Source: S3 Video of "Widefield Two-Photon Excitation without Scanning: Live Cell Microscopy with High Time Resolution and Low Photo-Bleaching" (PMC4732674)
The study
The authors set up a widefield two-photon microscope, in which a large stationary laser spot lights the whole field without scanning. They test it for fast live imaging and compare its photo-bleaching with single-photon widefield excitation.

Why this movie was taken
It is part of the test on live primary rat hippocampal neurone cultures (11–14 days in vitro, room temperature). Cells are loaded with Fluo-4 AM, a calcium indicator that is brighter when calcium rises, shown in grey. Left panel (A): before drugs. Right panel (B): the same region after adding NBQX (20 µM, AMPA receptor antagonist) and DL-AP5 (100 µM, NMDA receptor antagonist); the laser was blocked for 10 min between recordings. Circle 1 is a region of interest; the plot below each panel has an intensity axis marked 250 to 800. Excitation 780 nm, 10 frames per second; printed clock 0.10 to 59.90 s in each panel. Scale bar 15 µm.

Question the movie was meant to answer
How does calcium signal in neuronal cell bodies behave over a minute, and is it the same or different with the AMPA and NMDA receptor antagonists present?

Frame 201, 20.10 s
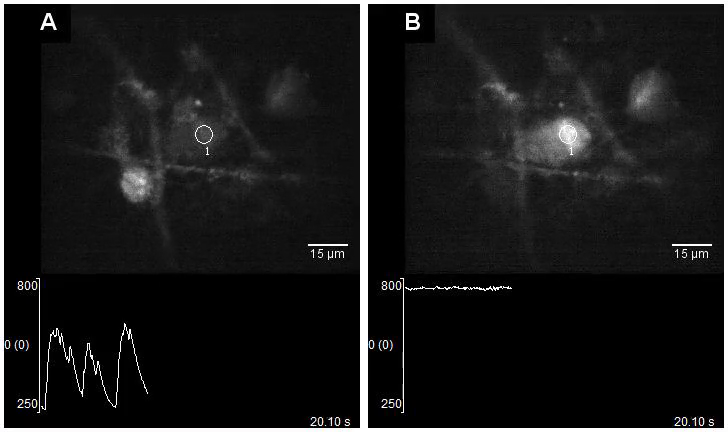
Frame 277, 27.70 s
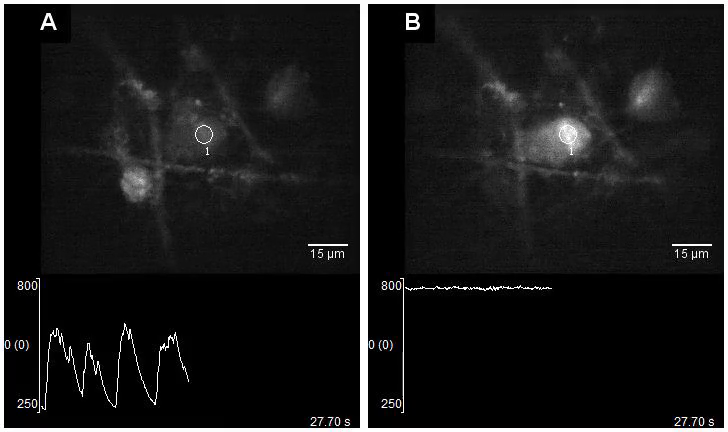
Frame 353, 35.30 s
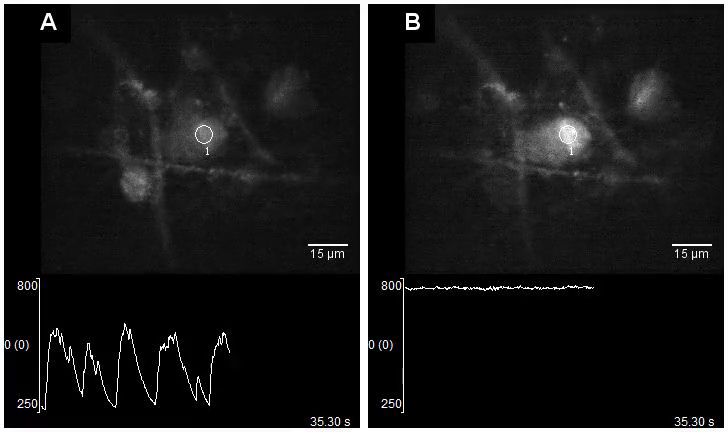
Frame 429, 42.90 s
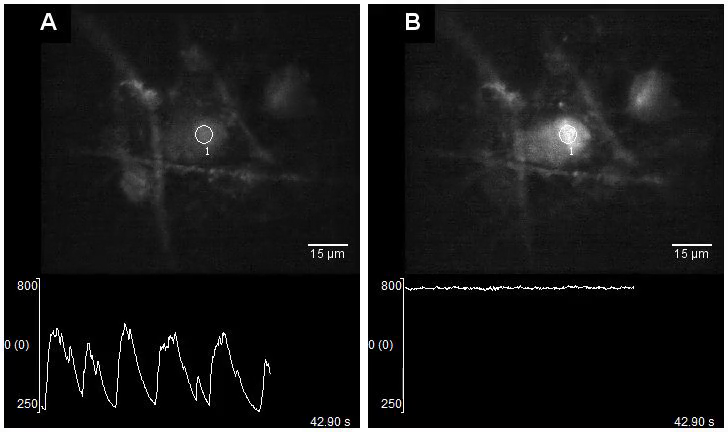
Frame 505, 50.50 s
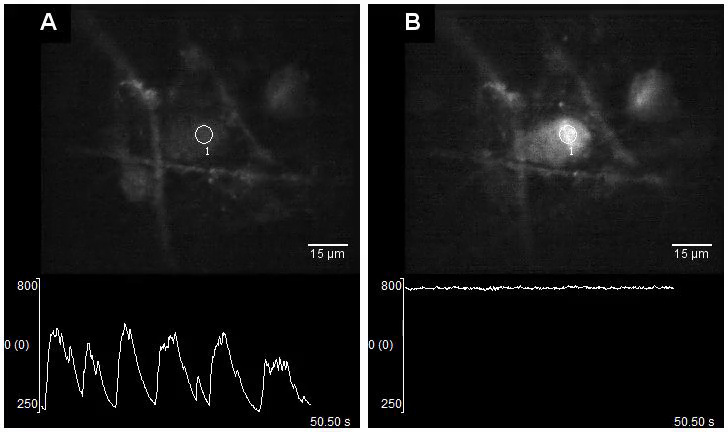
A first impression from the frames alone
Several slow changes before drugs move the field toward its appearance in the drug recording. From about 15 s the diagonal neurite brightens and stays visible. The rounded neighbour and its tuft fade and lose sharp internal texture. By the end, the field outside the two main cell bodies resembles the drug recording, where the diagonal neurite is visible and the bright rounded cell is absent. This suggests that part of the before/after difference began before any drug. One slow focus drift could link these changes, or a light- or time-driven change in several cells could. Drift alone does not easily explain why the circled cell's troughs stay near 260 and then read 760.

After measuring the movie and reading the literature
One cell fades while neurites brighten, before drugs
In this one recording made before any drug, a single bright round cell lost about three quarters of its glow without going out of focus while several nerve-cell processes brightened at different times, so part of the "before versus after drug" difference was already there before the drug.

The first reader saw several slow changes before any drug and suggested that one focus drift might carry the field toward its drug-recording look. The changes are real, in one field of one movie; the single cause is not supported.

What cannot be settled comes first. No second dye, unlit control or vehicle control exists, so neither the mechanism of the fade nor a role for light is tested.

One bright rounded cell holds its signal for about 15 s, then fades along an S-shaped course centred on 33 s, losing about three quarters of its excess. Its tuft fades in step, and so does the vertical neurite, which my first version wrongly called steady. This is not blur. Summed light falls at 5 of 5 radii, the surround dims, and the late cell is a 0.2-fold copy of the early one. Software blurring gives the opposite, as does the paper's own focus series.

Meanwhile other processes brighten at different times: the diagonal at 17-22 s, the upper-left neurite at 37-42 s, a fan at 46-49 s. In 3 of 3 rising neurites the summed signal rises at every width with no loss at the flanks, so they are not simply sharpening. Across the field, 20 of 376 tiles step up and 31 step down beyond anything in B. The falls cluster near 35 s; the rises do not.

Similarity to B grows from 0.59 to 0.885, but with the rounded cell and tuft masked it was 0.89 throughout. The convergence is therefore mainly one cell's disappearance. The circled cell's jump from about 260 to 760 is not foreshadowed.

Some evidence points the other way. A granular patch by the circled cell fades and does lose detail, a bead there seems to be back in B, and the image shifts by up to 0.6 px. A small or local plane change therefore remains possible there.

My best account of the rounded cell is dye leaving a failing cell (55%, inferred); a fall of high calcium in an intact cell is close behind (35%).

Neither other movie (0 of 2) shows such a fade. S1 shows slow brightening of two cell bodies, a rise the authors report and invoke for the level under drug. They plot only the circled region. The nearest paper I opened, on lysis of one astrocyte-line cell, makes this a new instance of a known kind. Its use is as a caution about a single before/after field.

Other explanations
(1) Raised calcium returning to rest in an intact rounded cell: 35%; uniform dimming to a fixed pattern fits equally. (2) One slow focus drift as cause of all: about 5%; against it the rounded-cell sums, ring and texture and summed neurite rises. Local or small plane change: open for the patch and bead, since the patch loses detail and small shifts occur; A and B also differ by about 9 px laterally. (3) Photobleaching alone: 5%; loss has a lag and is fastest at 34 s while the right cell stays at 42-44.5. (4) Laser or camera fluctuation: under 2%; tiles move both ways at once. (5) Compression: under 2%; keyframe jumps at frames 91, 181, 271, 361, 451, 541 do not match the main steps; only frames 2-8 are frozen. (6) One damage event spreading from a dying cell: 15%; the diagonal rises before the fastest loss but near its start (10% lost by 18.5 s); direction of cause untested. (7) Drug as cause of all the difference: excluded for the rounded cell (1 of 1); untested for the circled cell's jump from about 260 to 760, whose troughs do not rise in A (Fig 6).

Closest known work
Nearest: PMC9364045 (opened, passages). Laser lysis of one Fluo-4 loaded astrocyte-line cell gives calcium transients in neighbours through released ATP. Same: a failing cell beside calcium rises. Differs: deliberate killing, astrocyte line, rises follow lysis; here the rises last, are in neurites, and the first comes before the fastest loss. PMC4732674 (source, opened): slow rise of Fluo-4 signal in averaged cell bodies; no fading cell. PMC8720079 (opened, passages): loaded dextrans leave dying L929 cells; same principle, other cells and cargo. PMC8289853 (opened): dye entry as a test of membrane integrity; the test missing here. PMC4208781 (opened, passages): multiphoton photodamage raises intrinsic fluorescence; opposite sign to the fade, label-free. PMC9604026 (opened, passages): glutamate toxicity and calcium in neurons; no matching dye loss found in those passages. Left as new: only this instance, one cell and a few neurites changing before the drug in a published before/after field. Ten searches found no paper on this exact case; coverage is limited to the open collection.

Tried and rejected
One focus drift for everything: rejected. Whole-field convergence on B: rejected once the rounded cell and tuft were masked. My own claim that the vertical neurite is nearly steady: withdrawn. A loss front crossing the rounded cell: half-loss map near uniform. Rounded cell following the circled cell's bursts: detrended correlation 0.04 before 25 s, 0.14 overall. Compression keyframes: times do not match. First diagonal region lay off the neurite and was redrawn. Small waves by the B soma: not pursued.

